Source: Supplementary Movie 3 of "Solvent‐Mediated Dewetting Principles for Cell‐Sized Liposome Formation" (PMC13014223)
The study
The authors make water-in-oil-in-water double emulsions in a microfluidic chip as templates for cell-sized liposomes, and examine how the oil shell separates from the watery core (dewetting). No living cells are filmed. The core contains PEG; the shell is DOPC lipid in hexanol and paraffin oil (60:40 unless stated otherwise); the outer liquid is water with glycerol and, unless stated otherwise, poloxamer 188.

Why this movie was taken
In glass chambers, conditions differ between the edges and the centre. Here the emulsions are in a chamber closed by a gas-permeable PDMS membrane, through which hexanol can evaporate over the whole area. The membrane thickness for this movie is not given. It is a single top view in transmitted light, so colours at the droplet rims are not a fluorescent marker. The label says playback is 10 times real speed; no clock is printed. Scale bar 100 µm. The black title band is not part of the sample.

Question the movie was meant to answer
What happens to the double emulsions over time in this chamber, and does it differ between places in the field?

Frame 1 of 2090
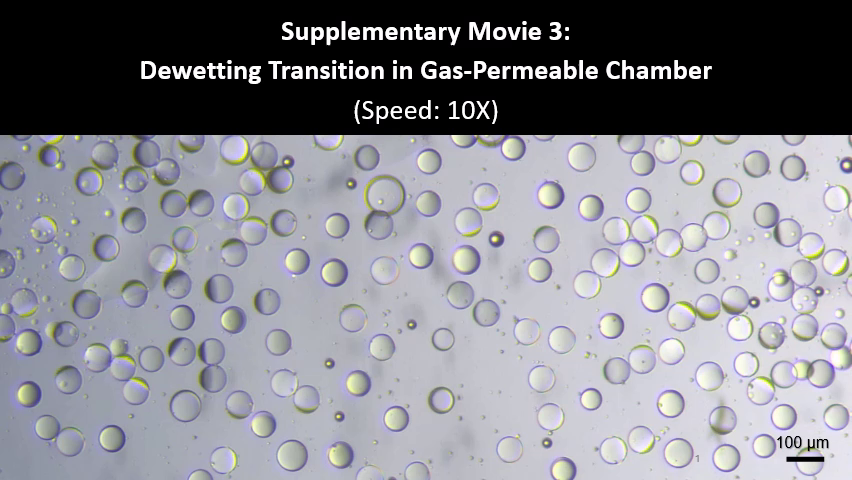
These are not cells but templates for cell-sized liposomes: each double emulsion has a watery, PEG-containing core inside an oil shell of hexanol and paraffin oil, suspended in glycerol-water with poloxamer. DOPC lines both oil-water interfaces as monolayers. Hexanol helps keep the lipid dissolved; as it passes into the surrounding water and evaporates, the remaining oil should become a poorer lipid solvent. The two monolayers can then adhere into a bilayer while the oil retracts into a pocket, with the balance of interfacial tensions and adhesion setting how far it goes. Because PDMS lets hexanol escape over the whole chamber, the experiment asks whether dewetting becomes more uniform than in glass, where edge and centre differ.

At the start, the emulsions are mostly intact, round and roughly 70 µm across, and none shows an obvious oil bud outside its outline. Many are divided by a straight or gently curved boundary, so oil and core are probably already unevenly arranged, with the oil thicker on one side. Others look uniform, perhaps because their shells are more even or their axes point toward the viewer. Both forms occur across the field, and one image cannot tell an off-centre core from early dewetting. The small free droplets are probably stray oil.

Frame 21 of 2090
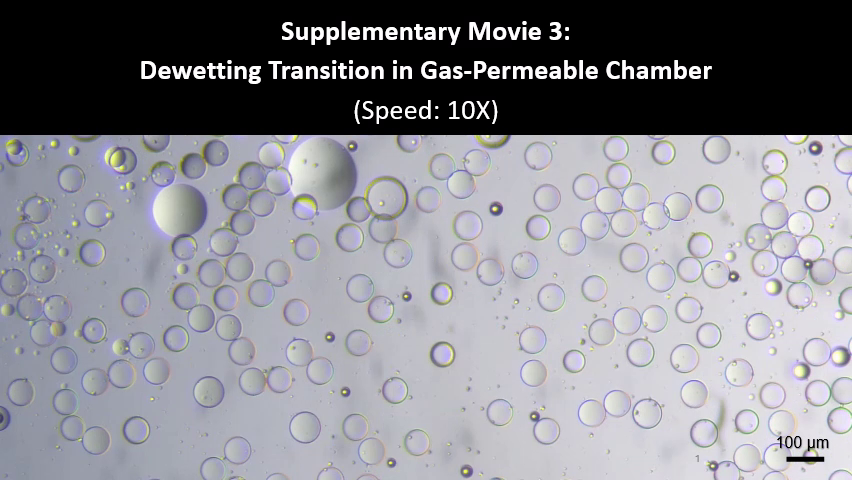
The double emulsions shift and the oil in most shells is either redistributed or reoriented, with no clear sign yet of dewetting. The population is recognisably the same but most of it is displaced together, in the direction of its later slow drift, in a single step after an opening stretch in which nothing moves at all. The opening is therefore probably a held image followed by a cut, and an unknown amount of hexanol loss may lie in the gap.

Most emulsions have lost the internal boundary and now look uniform, with thin rims. Their shells may have evened out, or the lighter oil may have risen to the top of each core, where a top view hides it. The early boundaries are therefore weak evidence for dewetting, which should not simply reverse. No oil buds project from the outlines.

The change is uneven: near the two large bodies that have appeared, several emulsions keep thick rims or divided interiors. These bodies, roughly 145 and 190 µm across, are probably oil or trapped gas, and may disturb nearby flow, lighting or hexanol exchange.

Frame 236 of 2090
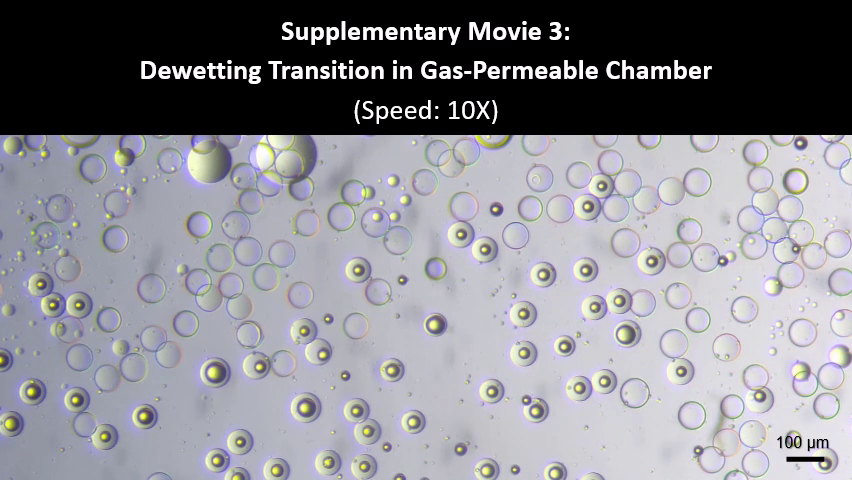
Dewetting has begun: in roughly a third of the emulsions, the oil shell has gathered into a compact drop centred over the core. The oil probably sits on top because it is lighter than the glycerol-water, so my earlier reliance on buds projecting sideways was a poor test. Loss of hexanol has probably made the remaining oil a poor enough lipid solvent for the DOPC monolayers to adhere, but a top view cannot show the bilayer or whether the oil has detached.

Each emulsion stays thin-rimmed, then switches quickly, with few caught part-way, as expected if slow solvent loss reaches a threshold. The first switched along the lower border, followed by others farther up, while most in the upper band and at the far right remain intact. Dewetting is therefore not simultaneous even under PDMS, and unswitched neighbours suggest shell differences too.

The two large bodies have shrunk, consistent with dissolving oil or gas, and one oversized emulsion beside them broke up early into small droplets.

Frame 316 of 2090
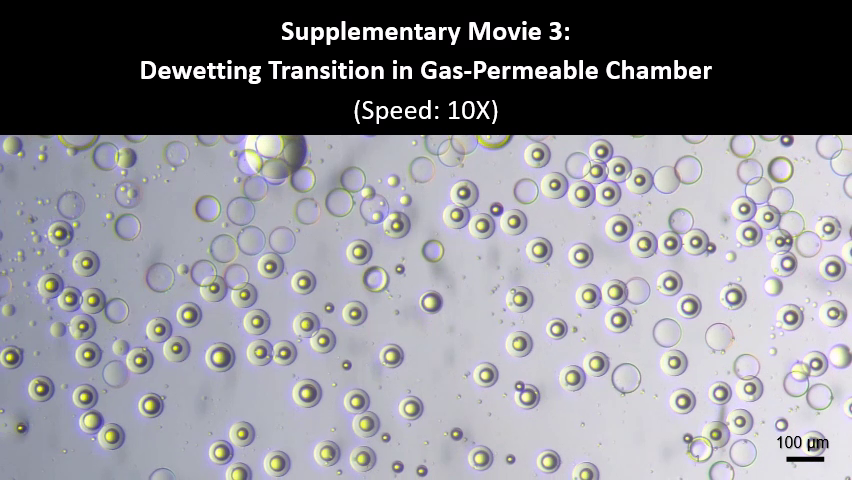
Dewetting has spread through most of the population, from roughly a third of the emulsions to about three fifths. Much of the upper centre has now switched and the far right is mixed, so the early spatial difference was partly one of timing. The pace is hard to judge, because the whole field jumps by about 13 µm in one step at the end of the interval and several shells switch within it, so some time is probably missing there.

The emulsions caught mid-switch suggest how each one goes. A small ring or crescent opens within a uniform shell, the oil collapses into an off-centre drop, and the drop then settles over the core. The opening is probably where the DOPC monolayers first adhere, with the contact patch expanding as oil retracts. Re-centring supports buoyant oil turning the pair upright.

Most of the unswitched emulsions lie in the upper left, many around the large bodies, with others across the upper and far right. If those bodies contain hexanol-rich oil, they could locally delay solvent loss, but shell variation is an alternative. One body ends by coalescence rather than the dissolution I suggested: it drifts against the other, joins it through a broad neck and is drawn in within a few frames.

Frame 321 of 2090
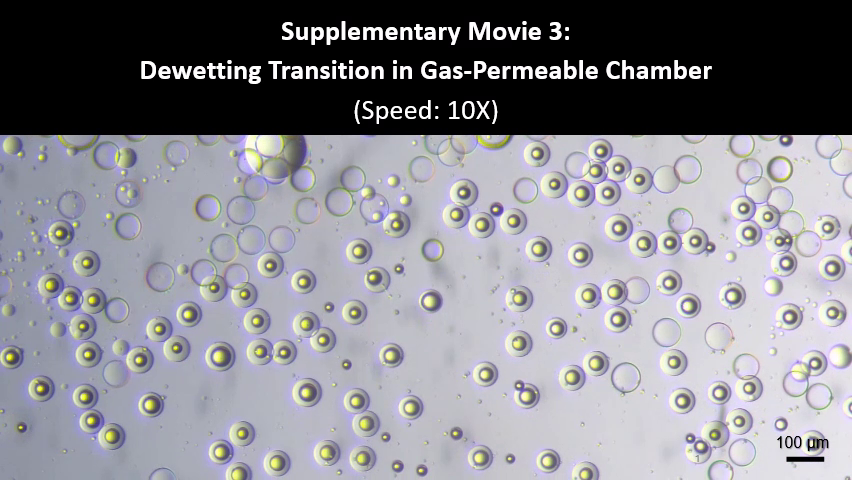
Two emulsions caught part-way through dewetting now complete the switch, while almost all the rest hold still. The clearer one, left of centre, had a thick oil ring around an open patch. Within about three frames its oil collapsed into a compact drop against one side of the core, and by the current frame the drop has moved back toward the middle. The second, near the scale bar, likewise exchanges its thick ring for a single drop. This directly supports the sequence I proposed: opening, off-centre collapse, then re-centring.

At tenfold playback, the collapse probably takes only seconds. Hexanol loss therefore likely sets when a shell becomes unstable, while interfacial tension and monolayer adhesion then drive rapid retraction against viscous drag. A small, thick-rimmed emulsion nearby remains unchanged, so a thick rim alone does not mean dewetting is under way. Thin-rimmed neighbours also stay intact, suggesting that each emulsion crosses its threshold independently rather than being triggered by another's collapse.

At the lower left, a dark oil drop sits in a faint, fading pale halo where a dewetted emulsion stood just before this interval. Its core has probably ruptured, so completing dewetting does not guarantee a stable compartment.

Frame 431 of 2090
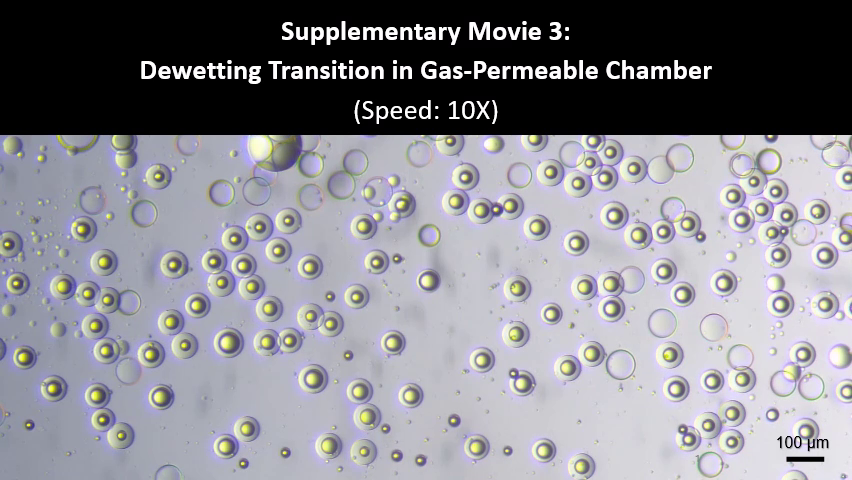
The delayed group in the upper left now dewets, one emulsion after another, as expected if local hexanol loss brings each shell to its threshold in turn. About six neighbours below the large body switch, while those nearest it stay intact, which fits my guess that it holds hexanol-rich oil. Shells switch elsewhere too, at the upper border and several at the right, bringing the dewetted share to about three quarters, so shell differences probably matter as well. The route is unchanged: a ring around an open patch, then an off-centre drop that re-centres.

Finished emulsions now take a further step. Their caps have slowly broadened, probably as residual oil drains into them. In two, at the lower left and lower centre, the broad cap abruptly becomes a compact, dark-rimmed drop while the core stays round. The oil probably rounds up as its contact with the core shrinks, which would leave more of the core bounded by bilayer.

Two others near the lower border go on to fail: the cap rounds up, then the core shrinks and vanishes, leaving the drop. Bilayer rupture is the likeliest cause. The emulsions also drift slowly closer together from left and right, perhaps on weak evaporation-driven flow.

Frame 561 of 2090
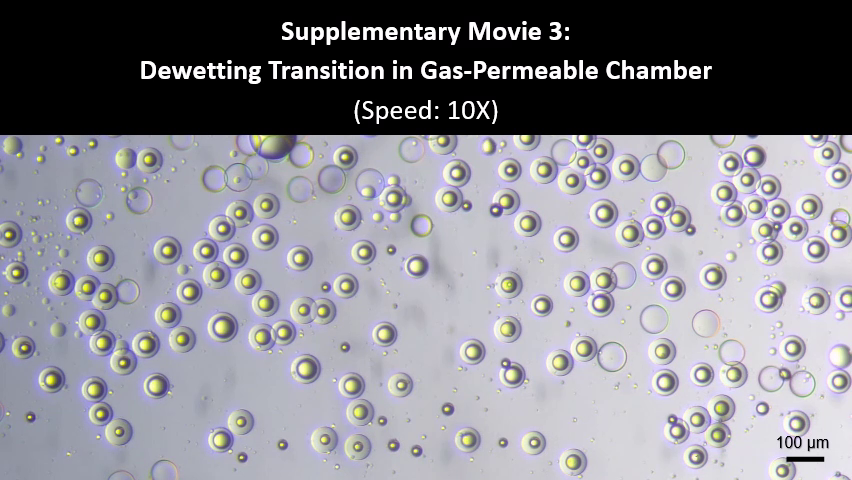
Dewetting continues at a slower pace: roughly ten to twelve more emulsions collapse their oil into a drop. This is the tail expected if slow hexanol loss brings the most resistant shells to threshold last. Most of the new switches are among the upper-right holdouts, with others at the left, upper centre and lower right. One also occurs near the large body, where an intact shell shows a small inner ring and soon afterwards holds a compact, nearly centred drop.

Most neighbours of that body remain intact, but so does a group in the middle and lower right, far from it. A local hexanol reservoir therefore cannot explain all the delay. Differences in shell composition or thickness remain plausible; so does depth, because several holdouts overlap neighbours without deforming.

Finished emulsions keep changing. In about five, mostly in the lower half, the broad cap abruptly rounds up into a compact drop while the core keeps its outline. In one at the upper centre the rounded drop swings to the edge of the core, and the core then fades within a few frames, as expected if the bilayer ruptures and releases the PEG solution.

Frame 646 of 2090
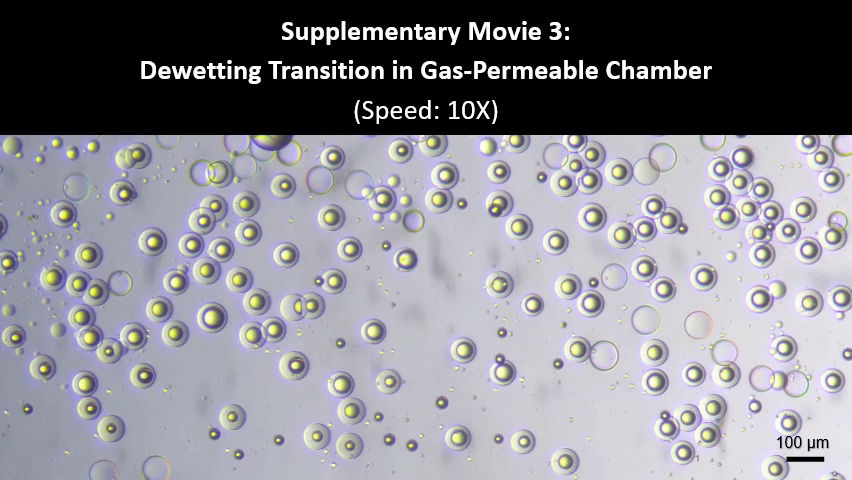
Dewetting slows further, while failure of finished emulsions becomes common. About four more shells switch, all in the upper left to upper centre. One near the large body collapses into an off-centre drop that soon re-centres, and another, farther left, passes through a thick ring first. An overlapping shell closer to the body also opens, so if that body is a hexanol reservoir it only delays neighbours. Holdouts at the middle right and lower right remain intact.

Five dewetted emulsions, four right of centre and one near the lower border, lose the core and leave only a small oil drop. In the best resolved cases the broad cap first rounds up, then the core shrinks over several frames, sharp on one side and dissolving into a diffuse pale plume on the other. That is emptying through an opening, so bilayer rupture fits better than a core that detaches and drifts off. The drop left behind is about 30 µm across, roughly the oil of a one-micrometre shell around such a core. Some similar dark drops elsewhere are therefore remnants of failures rather than stray oil, as I first suggested.

In one touching pair, a finished oil drop shifts sideways and stays there. Its oil cap can evidently still move, perhaps by tilting.

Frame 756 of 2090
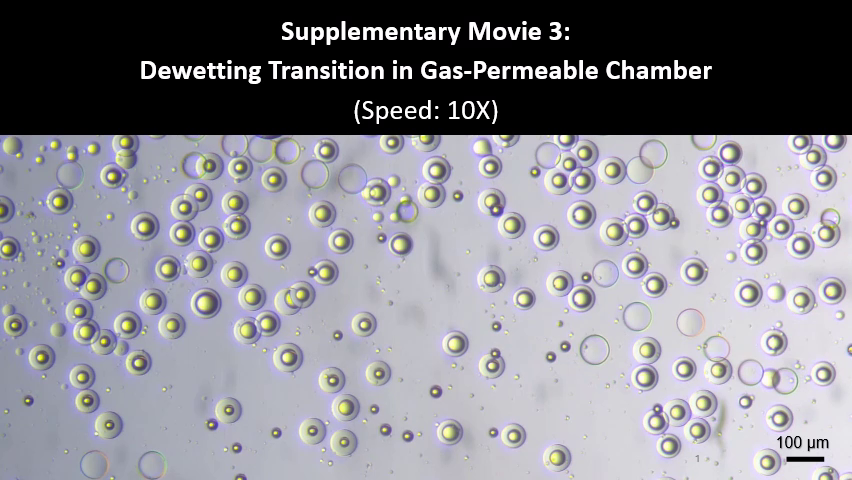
Dewetting has slowed to a few events. An overlapping emulsion near the large body, already part-way through, gathers its oil into a compact drop, and its intact neighbour then opens a small inner ring and soon carries a centred drop. Two more shells switch at the upper border and at the far right edge. The other holdouts, near that body and at the middle and lower right, stay thin-rimmed, so they are probably still above the threshold for monolayer adhesion or have shells that resist it.

Two finished emulsions, one right of centre and one at the left, lose their cores and leave small dark drops, again probably by bilayer rupture.

At least four others keep their cores while the broad cap abruptly becomes a much smaller, dark-rimmed drop. Gradual hexanol loss would not act so suddenly, and no oil is seen leaving. More likely the cap, a broad lens until now, rounds up as its contact with the core shrinks. The drops that remain when cores fail are similar in size, as expected if such a drop holds nearly all the oil. Rounding up would bring the core closer to a liposome with an attached oil bead.

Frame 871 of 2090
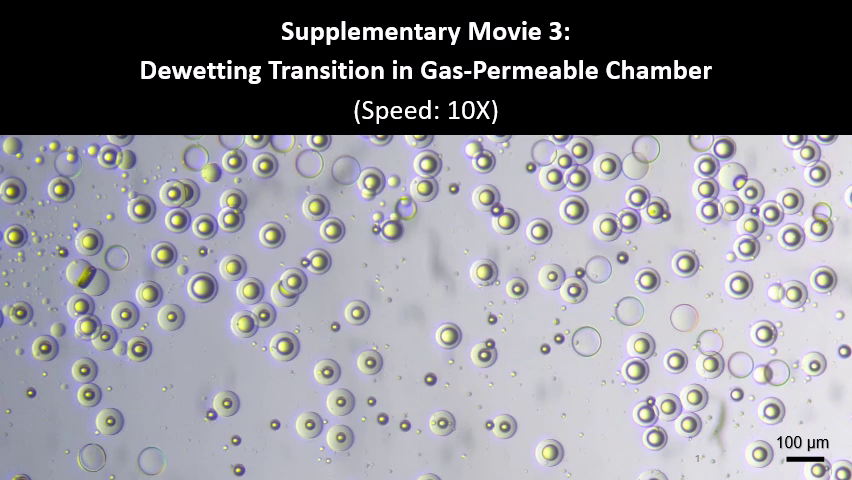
The system has largely moved on from dewetting to rounding-up of the oil. About ten finished emulsions, many in the lower half of the field, abruptly exchange a broad cap for a compact drop while their cores keep their outlines. One shell still dewets at the upper border, near the site of the large body, through a small inner ring and an off-centre drop; another at the lower left begins to deform. The middle- and lower-right holdouts stay intact.

Three finished emulsions, one right of centre, one left of centre and one beside an upper-left holdout, lose their cores and leave small drops, again probably by bilayer rupture. At the upper right, a free drop touching a finished emulsion disappears as that emulsion's oil shifts to the side, suggesting that the two oils merged.

In a touching pair at the left, both centred caps suddenly give way to one elongated oil body wedged between two separate cores. The caps have probably coalesced while the cores stay apart. My earlier view that touching pairs resist fusion therefore holds for the cores but probably not for their oil.

A pale free droplet beside the lower-right holdouts collapses into a small dark drop, then regrows to about its old width, so apparent width is a poor guide to oil volume.

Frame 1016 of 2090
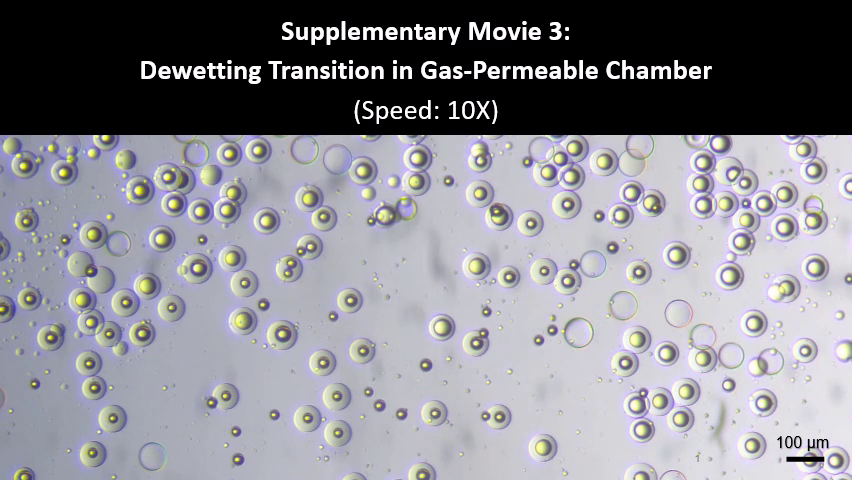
Rounding-up of the oil continues, and one holdout still switches. Near the lower left border, an intact shell whose rim was already uneven gathers its oil into a drop over the core while its neighbour stays thin-rimmed. The group at the middle and lower right stays intact.

In the touching pair at the left, the shared oil body narrows from a broad band to a small drop between two still separate cores. No oil is seen leaving, so the band has probably rounded up much as single caps do, shrinking its contact with each core. The change did not destroy the cores.

About nine single emulsions across the field also keep their outlines while their caps abruptly become compact, at different times, so rounding-up is a separate event in each. Three others, one at the upper right and two left of centre, lose their cores and leave dark drops, probably through bilayer rupture. One of the left-hand drops comes to rest on a surviving neighbour, which then carries two drops. Dewetting thus leads to divergent states: broad cap, compact drop on an intact core, or failure.

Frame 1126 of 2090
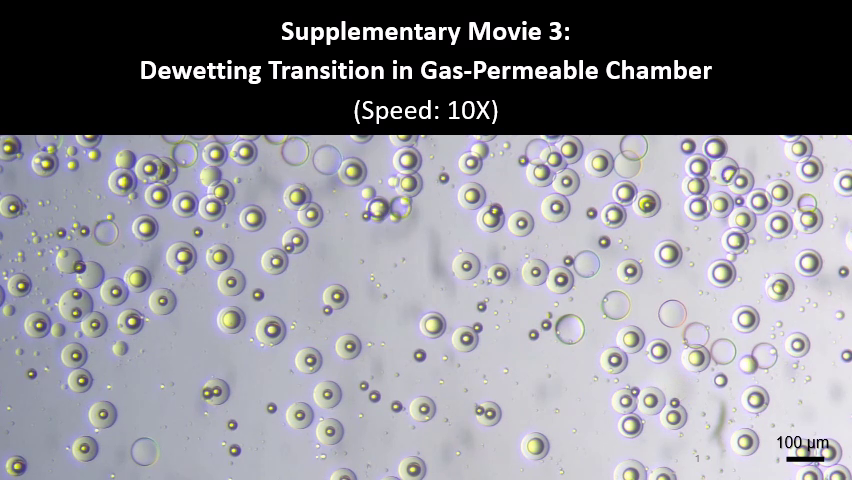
Ageing now includes core fusion. At the left, two touching dewetted emulsions suddenly become one round body carrying two separate oil drops. It is roughly a quarter wider than either parent, about the size expected if both core volumes were combined. My claim that touching cores resist fusion was therefore too general. Probably the surfaces bounding the two PEG cores joined and the mixed core rounded up under tension. The upper partner's broad cap is compact afterwards, so it probably rounded up around the same time. The nearby pair sharing one drop stays separate, so contact alone is not enough.

Failures also continue: one emulsion beside an intact upper-left holdout and another at the lower right lose their cores, leaving dark drops, probably by bilayer rupture. Near the centre, another core survives while its cap quickly becomes compact, as do a few elsewhere.

One holdout at the lower border to the right dewets. At the upper right border, a shell behaves differently: its rim thickens and widens steadily, then collapses to a dark drop, perhaps after swelling or spreading on the PDMS. No middle-right holdout dewets, so remaining solvent loss is either very slow or insufficient for these shells.

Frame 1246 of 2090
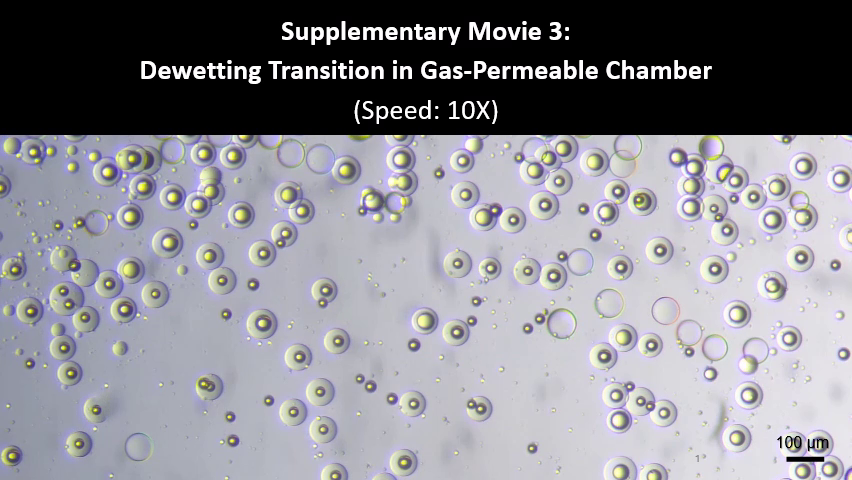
Rounding-up and failure continue side by side, and the mechanism of failure is clearer. Two finished emulsions with large caps, one at the lower centre and one left of centre, lose their cores. In each, the broad cap becomes a compact drop in the same step as the core begins to empty; the core then shrinks from one side into a diffuse pale cloud that disperses. That is what release of a PEG-rich core through a ruptured bilayer would look like. Rounding-up and rupture thus coincide here, perhaps because the retracting oil exposes or strains the bilayer. A third, overlapping a lower-right holdout, and a fourth at the upper right border also leave only dark drops.

At least eight other cores survive the same rounding-up, including two right of centre, so it is not always fatal. The fused emulsion at the left still carries two separate oil drops, perhaps because lipid and poloxamer stabilise their surfaces. The neighbouring pair also remains separate.

No holdout clearly dewets. At the upper right, however, one emulsion whose large cap covered much of its core opens from the centre into a ring that widens again, which could be re-spreading of oil over the core or onto the PDMS.

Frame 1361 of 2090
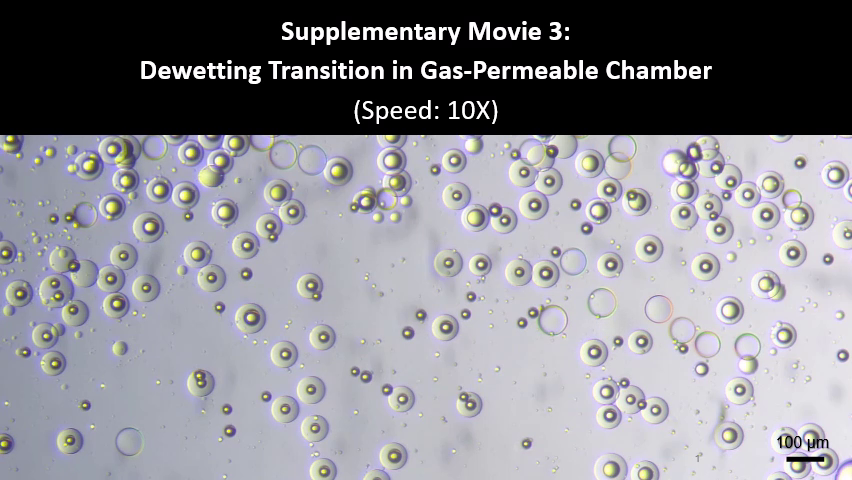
Scattered dewetted emulsions keep failing. One at the lower left, one near the centre with a large cap, another large-capped one at the upper right and later one right of centre lose their cores and leave small dark drops, probably by bilayer rupture; pale clouds mark the release in some. Their different timing and positions fit independent failures rather than one wave crossing the chamber. About eight other cores, including one at the left, survive as a broad cap abruptly rounds up.

A more disruptive event occurs at the upper left, where a finished emulsion overlaps a grainy body that is probably oil. The oil distorts, the core disappears, and a wispy remnant rounds into one pale drop that then widens. The two oils have probably merged as the core ruptured.

Near the upper border right of centre, a second touching pair repeats the behaviour of the left-hand one: two caps merge into one band between separate cores, which later narrows to a single drop. At the upper right, the ring that had re-formed grows thick and wide, then breaks up.

The fused emulsion still carries two oil drops. The holdouts at the middle right remain intact, so rupture of a close neighbour does not trigger their dewetting.

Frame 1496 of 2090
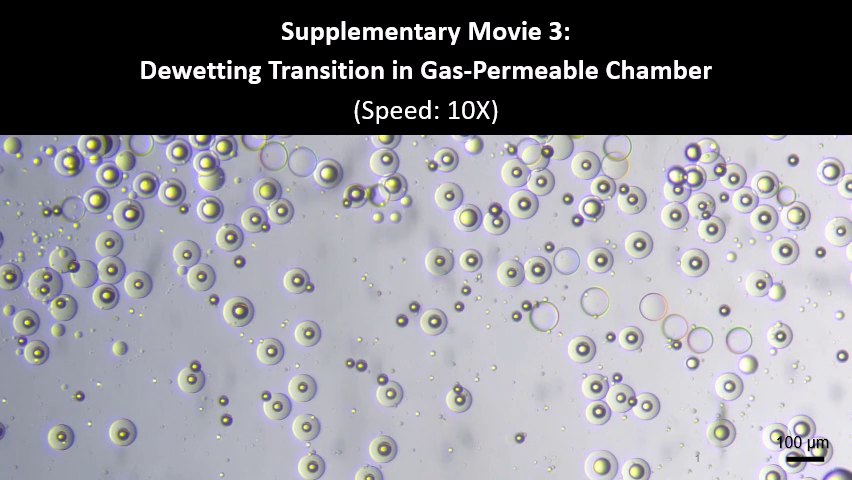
A late holdout finally dewets, so thin-rimmed shells can remain metastable for a long time and still be able to switch. Near the lower left border, the neighbour that stayed intact when its companion switched earlier opens an inner ring, and then carries a compact oil drop over its core. This tempers my suggestion that remaining solvent loss had become insufficient. Very slow hexanol loss may have brought this shell to threshold, or its film may have opened by chance. The whole middle-right group stays intact.

Finished emulsions still diverge. At the right, one large-capped emulsion loses its core: the oil becomes a compact drop at the edge while the core shrinks into a diffuse pale patch, again consistent with bilayer rupture and release of PEG. In contrast, several cores at the right and one at the left survive as a broad cap abruptly rounds up, with no departing drop seen. The fused emulsion still carries two separate oil drops, and the nearby pair remains separate, so neither contact nor a shared core guarantees coalescence.

